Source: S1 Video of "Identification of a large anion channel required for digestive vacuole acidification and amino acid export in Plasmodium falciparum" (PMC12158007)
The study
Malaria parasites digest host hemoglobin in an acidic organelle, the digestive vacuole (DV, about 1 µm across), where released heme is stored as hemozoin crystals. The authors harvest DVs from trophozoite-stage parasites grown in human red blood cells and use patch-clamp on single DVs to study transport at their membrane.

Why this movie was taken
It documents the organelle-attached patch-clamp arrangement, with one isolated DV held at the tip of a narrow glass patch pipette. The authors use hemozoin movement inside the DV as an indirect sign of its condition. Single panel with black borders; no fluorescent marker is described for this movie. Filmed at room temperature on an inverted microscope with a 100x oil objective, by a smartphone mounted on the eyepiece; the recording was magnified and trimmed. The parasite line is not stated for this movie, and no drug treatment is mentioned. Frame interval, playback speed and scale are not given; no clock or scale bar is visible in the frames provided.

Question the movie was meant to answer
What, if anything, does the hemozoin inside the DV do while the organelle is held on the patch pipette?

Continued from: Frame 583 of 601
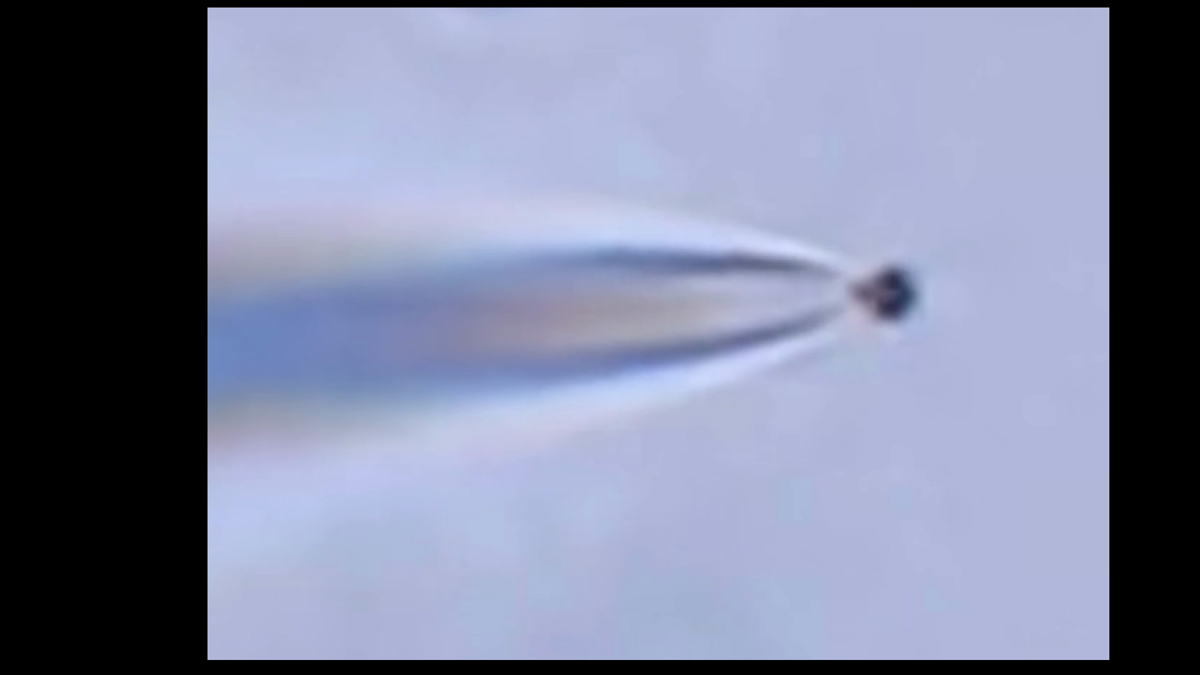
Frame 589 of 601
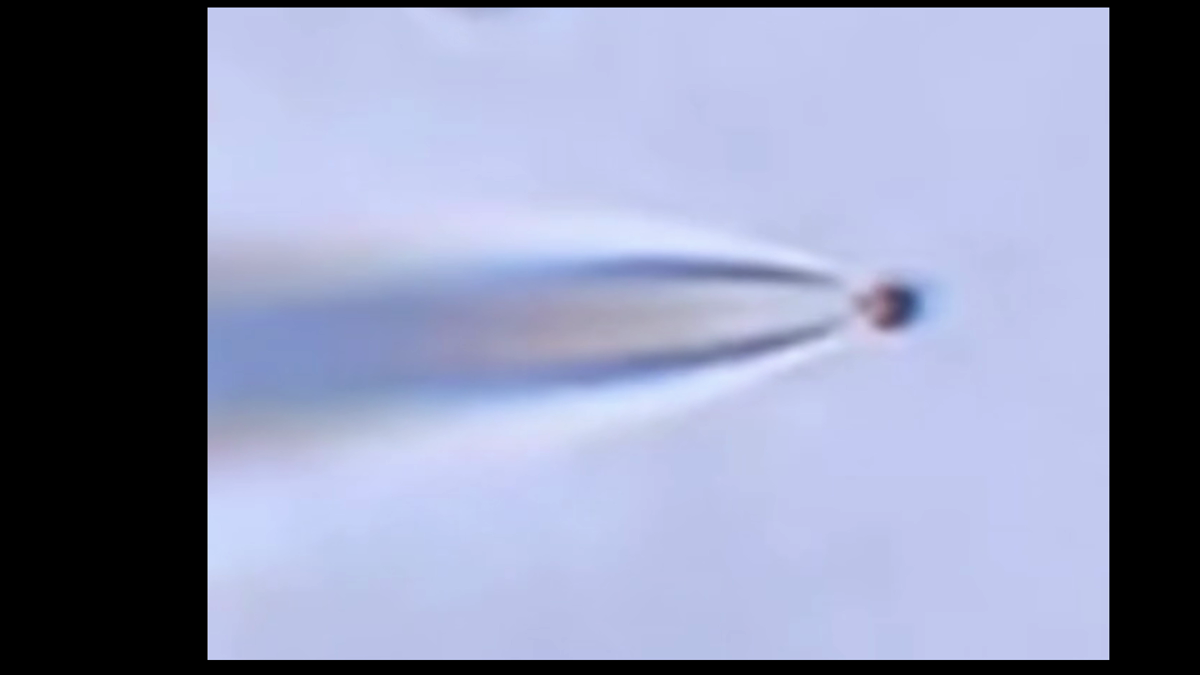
The hemozoin changes little over these few frames, keeping much the same arrangement: a dense mass on the far side, small pale gaps toward the pipette, and a small knob of pigment in the taper. The gaps shift and soften, and by the end the knob looks fainter and a little more set off from the rounder main body. The field brightens, the vacuole's far edge smears and the pipette walls soften slightly over the same interval. The paler, smoother pigment therefore probably reflects exposure and blur rather than crystal loss or dissolution.

The crystals may be briefly hindering one another in a crowded lumen, as in earlier slow stretches that later broke up, but the weaker contrast could also hide small movements. The interval is too short to count as arrest, and slow turning of a few crystals would be enough to explain the small changes. The vacuole shifts together with the pipette, keeps about the same size and releases no visible pigment, so it remains attached and its crystals contained.

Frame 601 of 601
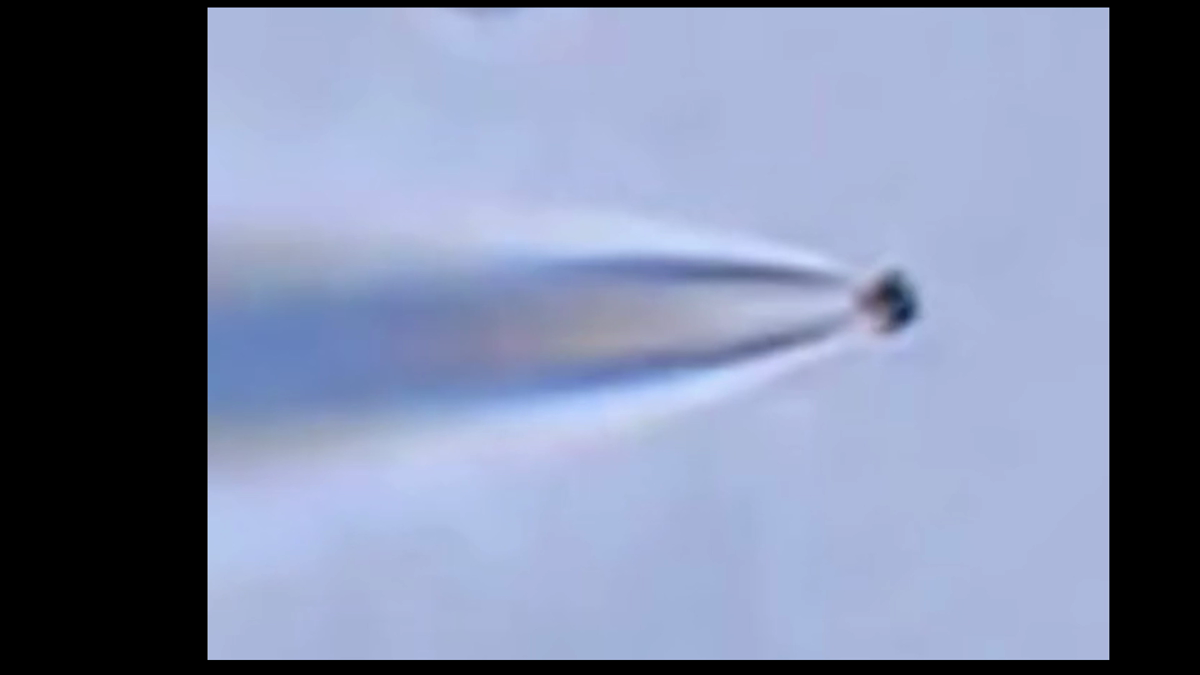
The hemozoin is still rearranging when the recording ends, so the preceding lull was not arrest. The crystals first change little, then fill in toward the glass as a tapered mass with a corner on the far flank. Pale gaps quickly split this mass into lobes. By the end, most pigment has gathered into a dense, angular body, with small pale spots on one pipette-facing flank and a dark base in the taper. The pipette walls are soft when the lobes appear and sharpen as the body packs, so focus and exposure may change how distinct they look. The move from two lobes to one angular mass is too large a change of layout to be blur alone, though rolling could contribute. The field dims at the end, so the darker pigment need not mean more crystal.

Across the movie, the hemozoin keeps moving without lasting clumping, visible escape or clear swelling. The isolated vacuole therefore probably remains enclosed and fluid inside while attached. Whether heat or surface chemistry drives the crystals, and whether the lumen remains acidic, stays unresolved.

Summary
The digestive vacuole is the malaria parasite's acidic compartment for digesting hemoglobin. It turns the toxic heme released there into hemozoin crystals, whose strong absorption and refraction make them visible without a label. Here one isolated vacuole stays at the pipette mouth from frame 1 to 601 while its crystals repeatedly rearrange. Real times are unknown, but the pigment pattern is largely renewed within about 20 frames, and nearly as fast late in the movie as early. A dense mass separates into two clumps by frame 13, then passes through curved, patchy and ring-like patterns by 41. Rings with pale centers recur (around 121, 157, 213–249, 445, 455, 469 and 491), alternating with dense packing. Pigment enters the tapered end near the glass and partly retreats (273–303), and crowds in again around 479. A small clump stands apart and rejoins near 547. Slower stretches (283–291, 475–483, 587–593) all give way to new arrangements. The pigment shows no lasting clumping or visible escape, and the vacuole no clear swelling, so it probably remains enclosed with a fluid lumen. Crowded crystals that shift, turn and overlap would explain the alternation of open and dense states.

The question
The hemozoin keeps moving inside the attached vacuole through the last frames. The movie answers this descriptive question clearly, though the type and cause of motion only partly. The best evidence is pattern change while the pipette stays similarly focused: the second opening and closing of the center by 237, the loosening by 273, the ring and its breakup by 493, and the separate clump near 547. The gap crossing from the far side to the pipette side by 249 argues against simple rolling about the pipette axis. Rolling, tumbling of a loose cluster and focus shifts may still contribute, and the last frames are also blurred and unevenly exposed. The movie cannot establish lumen pH, pump activity, electrical seal or driving force.

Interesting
First, rings and split clumps recur (157, 221–249, 445, 491). Crowding or loose crystal association may favor a few arrangements. Recurrence is fairly certain, its cause uncertain. High-speed polarization imaging could track crystal orientations and be compared with simulations of confined crystals.

Second, pigment enters and leaves the taper (273–303, 479–493). The lumen probably extends close to the glass, so crystals might touch the patched membrane and disturb recordings. I am moderately confident about the movement, but contact is speculative. A membrane dye, with imaging synchronized to current recording, would test it.

Third, motion continues outside the parasite, which suggests that ongoing hemoglobin delivery is unnecessary. Yet it need not last: in this study's movie of lost tumbling after about 1 h, an isolated vacuole's pigment is nearly still for a minute, whereas a fresh one keeps changing outline. The loss could mean crystals sticking together or to the membrane, a collapsed lumen, or a spent chemical drive, so heat and the proposed peroxide-driven propulsion both remain possible. Persistence here is clear, the mechanism unknown. Following one vacuole from moving to still while varying peroxide, with pH and osmolarity controlled, could separate them.

